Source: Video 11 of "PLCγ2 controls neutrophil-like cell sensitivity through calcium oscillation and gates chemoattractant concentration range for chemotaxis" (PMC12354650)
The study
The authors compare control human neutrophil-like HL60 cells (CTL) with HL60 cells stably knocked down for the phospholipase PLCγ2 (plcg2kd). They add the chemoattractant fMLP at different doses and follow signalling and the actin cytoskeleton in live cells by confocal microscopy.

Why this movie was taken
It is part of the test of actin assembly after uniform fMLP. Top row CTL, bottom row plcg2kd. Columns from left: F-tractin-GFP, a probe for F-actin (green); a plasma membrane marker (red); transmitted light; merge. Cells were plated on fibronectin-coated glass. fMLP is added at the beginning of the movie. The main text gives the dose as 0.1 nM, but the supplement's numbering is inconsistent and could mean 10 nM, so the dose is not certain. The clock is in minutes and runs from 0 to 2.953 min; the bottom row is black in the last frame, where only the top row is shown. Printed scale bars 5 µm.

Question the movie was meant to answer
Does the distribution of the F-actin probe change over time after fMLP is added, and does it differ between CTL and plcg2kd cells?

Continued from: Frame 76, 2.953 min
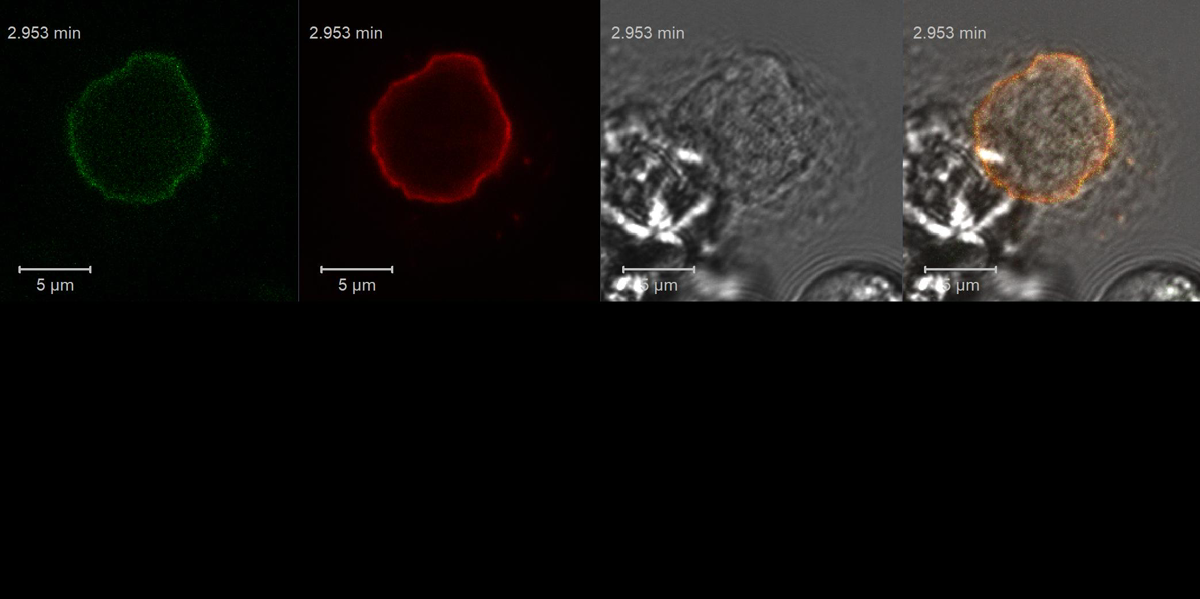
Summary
Neutrophil-like cells sense fMLP and, in neutrophils generally, relay it through FPR1, Gi, Ras/PI3K and Rac to Arp2/3, which builds branched actin that pushes the membrane out. Phospholipase C products can promote or restrain this pathway; for example, calcium helps recruit the Ras inactivator CAPRI, whose knockdown in HL60 cells gives excessive actin at saturating fMLP and very active protrusion at rest [PMC9630474].

At 0 min the CTL cell was round, with a thin F-tractin cortex and small tufts. By 0.6 min most tufts were gone. Brief folds came and went, and a knob grew by 0.95 min and broadened into a cap with about twice the F-tractin of the opposite pole by 1.3 min. The cap flattened and its enrichment faded to about 1.3-fold by 1.68 min. The cell became angular at 2.38 min and ended rounder with a blunt lobe at 2.95 min, without a dominant front. A surrounding skirt, probably a spread lamella, kept ruffling.

The plcg2kd cell began elongated. It extended F-tractin-rich folds by 0.42 min and a long convoluted sheet by 0.83 min, with an internal F-tractin patch at the opposite end. Lamellae on several sides then appeared, largely between 1.0 and 1.08 min. It is not shown after 1.25 min.

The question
The movie answers this partly. F-tractin distribution changes in both cells. In the CTL cell it goes from tufts (0 min) to a fairly even rim (about 0.7 min), to a mildly polarised cap (about 1.0-1.6 min) and back to a nearly even rim (about 2.3 min on), with no cortical surge. Membrane marker rises and falls almost as much at the cap, so extra membrane explains much of it. In the plcg2kd cell, F-tractin summed over the section rises by about 30% within 10 s and largely falls back by 22 s; it then appears in large folds, an internal patch and multiple lobes. Its ruffles are visibly larger within the shared 75 s, consistent with PLCγ2 restraining actin assembly.

Cause is not established: there is one cell per condition, the starting shapes differ, and there is no pre-stimulus baseline. Section heights may differ or shift. In companion movies, both CTL and plcg2kd cells can already be ruffled or elongated at time zero, so basal activity could contribute. Response duration cannot be compared because the plcg2kd row ends early. The uncertain dose also limits interpretation.

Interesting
1. The plcg2kd cell's internal F-tractin and membrane-marker patch (0.83 min) and the ring around a dark centre (1.04-1.25 min) coincide with a ringed structure visible in transmitted light from the start. It may be a pre-existing vacuole or invagination acquiring actin, or simply coming into section; a new macropinocytic cup is less likely. Confidence is moderate that it predates the response and low for what it is. Test with fluorescent dextran before and after fMLP, z-stacks and PIP3 or active-Ras probes.

2. The CTL cell's skirt probably is a thin lamella that ruffles below the imaged section. One fold moved toward the cell at roughly 0.2 µm/s between 2.03 and 2.17 min, as a ruffle travelling back over a lamella would. Its actin response may therefore be underestimated. Confidence is moderate. Test by measuring total F-actin in volumetric or TIRF movies, with phalloidin staining at fixed times.

3. The plcg2kd cell shows lamellae at both ends and a flank by 1.25 min, so PLCγ2 might help limit competing fronts. Confidence is low: the outline in section grew by about a quarter within 5 s on all these sides, so some lamellae may have entered the focal plane. Test by counting fronts in z-stacks of many shape-matched cells, with PLCγ2 re-expression and a catalytically dead control.

